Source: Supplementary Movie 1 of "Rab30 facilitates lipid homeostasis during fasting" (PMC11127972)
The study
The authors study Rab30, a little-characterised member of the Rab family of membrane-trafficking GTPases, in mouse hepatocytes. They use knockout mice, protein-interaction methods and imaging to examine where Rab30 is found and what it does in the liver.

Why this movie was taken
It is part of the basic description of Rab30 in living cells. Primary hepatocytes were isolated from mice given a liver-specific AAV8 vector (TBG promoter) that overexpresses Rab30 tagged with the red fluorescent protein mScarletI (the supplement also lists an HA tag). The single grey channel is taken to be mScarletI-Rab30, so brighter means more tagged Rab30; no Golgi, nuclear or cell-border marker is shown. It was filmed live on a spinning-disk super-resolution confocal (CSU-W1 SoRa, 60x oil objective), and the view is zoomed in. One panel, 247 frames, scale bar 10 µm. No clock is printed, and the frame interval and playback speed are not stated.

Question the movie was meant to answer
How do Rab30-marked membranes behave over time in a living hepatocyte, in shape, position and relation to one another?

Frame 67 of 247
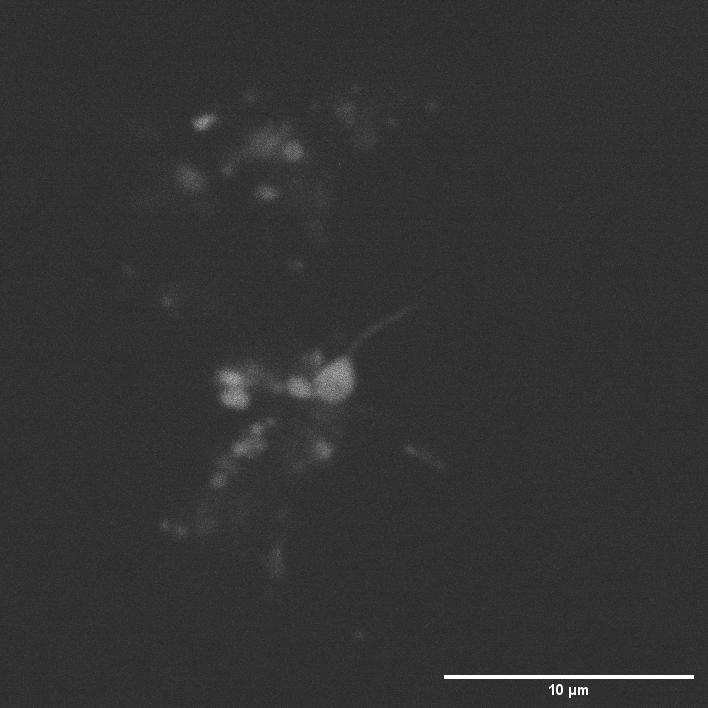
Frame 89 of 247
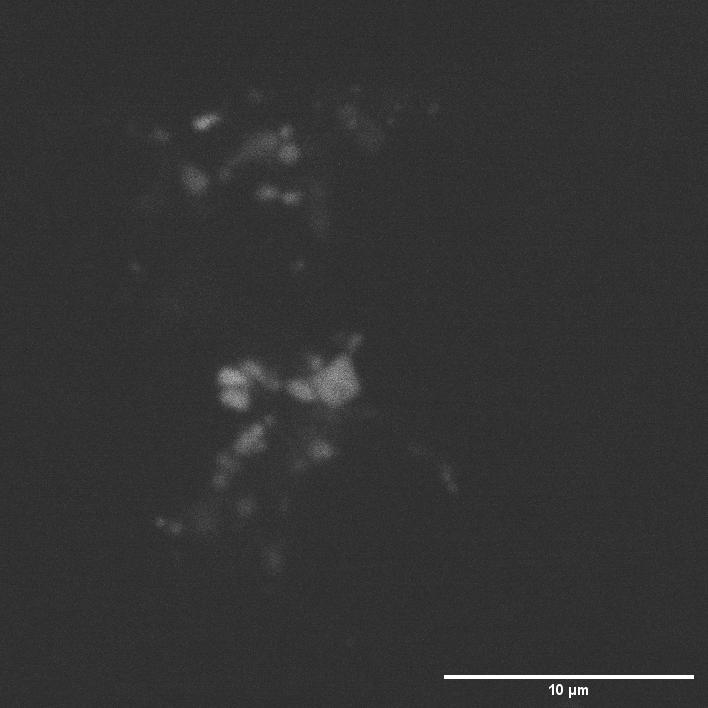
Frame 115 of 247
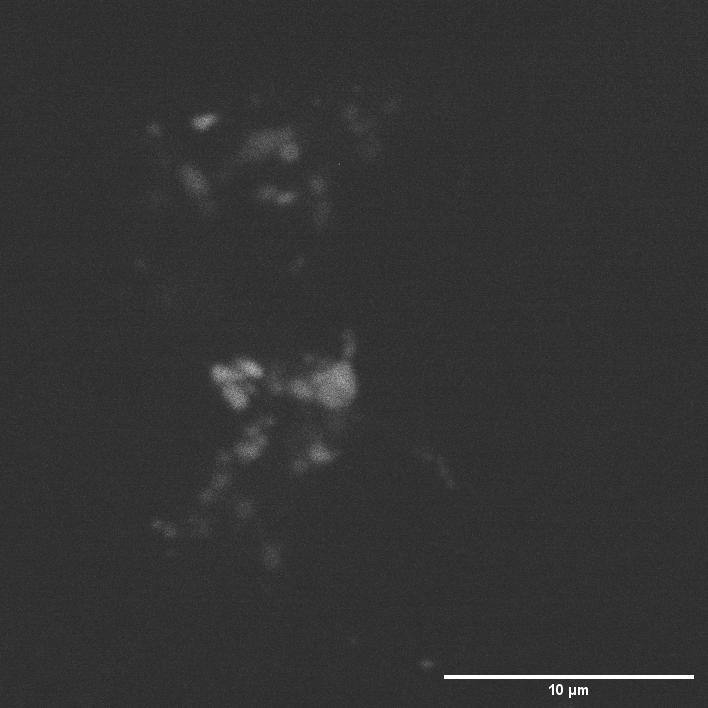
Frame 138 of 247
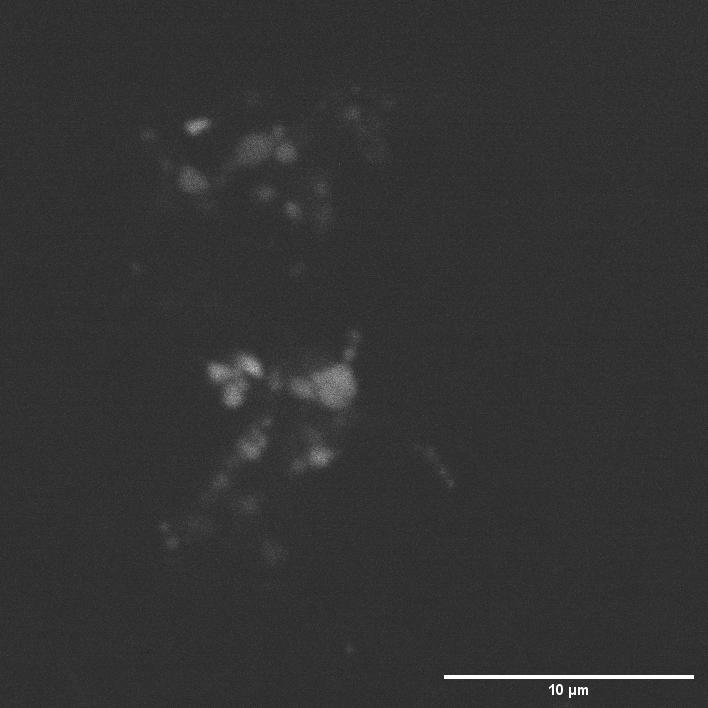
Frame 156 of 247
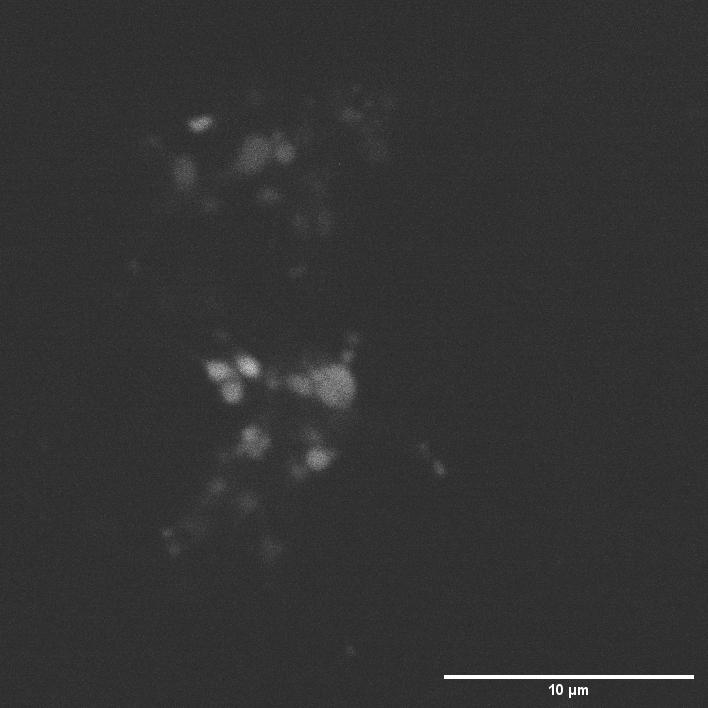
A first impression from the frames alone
A peripheral Rab30 carrier runs about 2.5 µm, stops, and returns along nearly the same path. The notes miss this. A small, slightly elongated spot is absent at frame 92 and present at frame 99. It shifts steadily sideways through frames 106, 113 and 115 to a turning point near frame 120, is partly back at 127, is close to its entry point at 134, and is gone by 138-141. Both legs follow almost the same shallow line, and the return takes fewer frames than the outward run. This is among the clearest long-range transport in the movie. It runs across, not toward, the bright group. Established: cargo carrying both kinesin and dynein can reverse on a single microtubule. Inference: Rab30 carriers may recruit opposing motors. Two carriers passing in opposite directions, with only one in focus at a time, would look similar.

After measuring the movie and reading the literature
One Rab30 carrier reverses along its own track
In a living mouse liver cell, one small Rab30-marked carrier travelled about 3.5 µm, turned round without a clear pause and went back over nearly the same path, as many motor-driven vesicles in other cells are known to do.

What cannot be tested comes first: the movie has no microtubule label, drug or motor inhibition, so the mechanism is inferred. The claim rests on one event.

That event is real. Well below the bright Rab30 organelles, a small carrier comes into focus at frame 93, runs sideways and slightly down, turns at frame 118 and fades by frame 136. The kymograph is one continuous V, with no break at the turn and never two moving spots. Brightness and size match on both legs. An unsupervised tracker found it as the only back-and-forth run over 0.8 µm, 1 of 9 tracks that travelled more than 1.5 µm. This rules against two carriers passing.

Some details change. The run is about 3.5 µm each way, not 2.5. It does not stop for more than about two frames. With about 0.2 s per frame, inferred from Fig. 2e, it takes about 5 s out and 3.6 s back, at 0.74 µm/s out, then 0.65 rising to 1.49 µm/s back. The return lies within 76 nm of the outward path until frame 131, then departs by up to 210 nm. This counts against strictly one track, although a nearby dot also shifted about 0.3 µm. Field drift is too small to explain the run.

Motor-driven transport with a reversal on one microtubule or bundle fits best. The speeds suit dynein and kinesin, and reconstituted two-motor vesicles reverse, although only 19% do so without a pause. A retracting tubule tip remains possible if its shaft carries little Rab30: the trailing path is no brighter than in control frames, while a visible tubule is easily measured. One motor type switching between antiparallel microtubules cannot be excluded. Nothing shows that Rab30 recruits motors.

Movie 2 holds one similar turn among 11 candidates viewed of 52, clean only near frame 130. Movie 3 holds none in 14. So reversal is seen more than once, but its frequency is unknown.

The source paper reports dynamic budding and one protrusion, and its Fig. 2e marks only that; reversals and motors were not found in its text or searched supplements. Bidirectional carriers are established, most closely for Rab6 vesicles. What remains new is a single measured example on a little-studied Rab in hepatocytes: a clean but ordinary result.

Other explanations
1. Two carriers passing, one in focus at a time: unbroken trace, one spot, same brightness and no gap. About 2%.
2. Tip of an extending and retracting tubule: fits the shared path and faster return. Trailing-path signal is 48.75 against 48.54 off the path, a small excess, but control frames 60-85 without the carrier show the same (48.80 against 48.54). The visible central tubule reads 58.6 against about 49, so a bright tether is excluded but a Rab30-poor one is not. About 10%.
3. One motor type changing between antiparallel microtubules in a bundle: 0-76 nm overlap is below resolution, and the late divergence (92-210 nm) fits it. The speed change does not decide. About 25%.
4. Microtubule sliding or bending, or actin/myosin transport: not tested. About 8%.
5. Stage drift: at most 0.16 µm. Under 1%.
Rivals 3 and 4 overlap with 'motor-driven', so the figures do not sum to one.

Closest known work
Nearest: PMC7710357 (passages opened): Rab6 secretory vesicles carrying kinesins move both ways and reverse in cells. Same: a Golgi-derived Rab carrier reversing. Differs: Rab6, motors labelled, other cell types.
PMC10662051 (opened): two-motor vesicles reverse in vitro (145 reversals; 19% instantaneous). Same behaviour and speed range; no Rab30, no cell.
PMC7039206 (passages opened): Rab30 is the Rab best captured with TPD54 nanovesicles; no carrier reversals in the passages read.
PMC9166830 (passages opened): calls active nanovesicle transport an open question. This carrier need not be a nanovesicle.
What is left as new: one measured example of a Rab30-labelled carrier reversing in a hepatocyte. No earlier one turned up in 9 searches, which covered only titles and abstracts of openly licensed papers.

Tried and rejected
- First fit followed the burned-in scale bar from frame 113; redone with it masked.
- First positive control for the tether test was misplaced; redone. The co-moving average in a check was not used: it showed a background slope and no clear tether peak.
- Structure at right (x about 420, y about 480) is a changing tubule or bead chain, not a shuttling carrier.
- Tracker candidates in Movies 2 and 3 were mostly wandering or false links; Movie 2 frames 24-97 rejected as multi-step wandering. 41 of 52 Movie 2 candidates were not viewed.
- Absolute speeds for Movies 2 and 3 not given: frame interval unknown.
- Two analysis runs failed on software or memory errors and gave nothing used here.

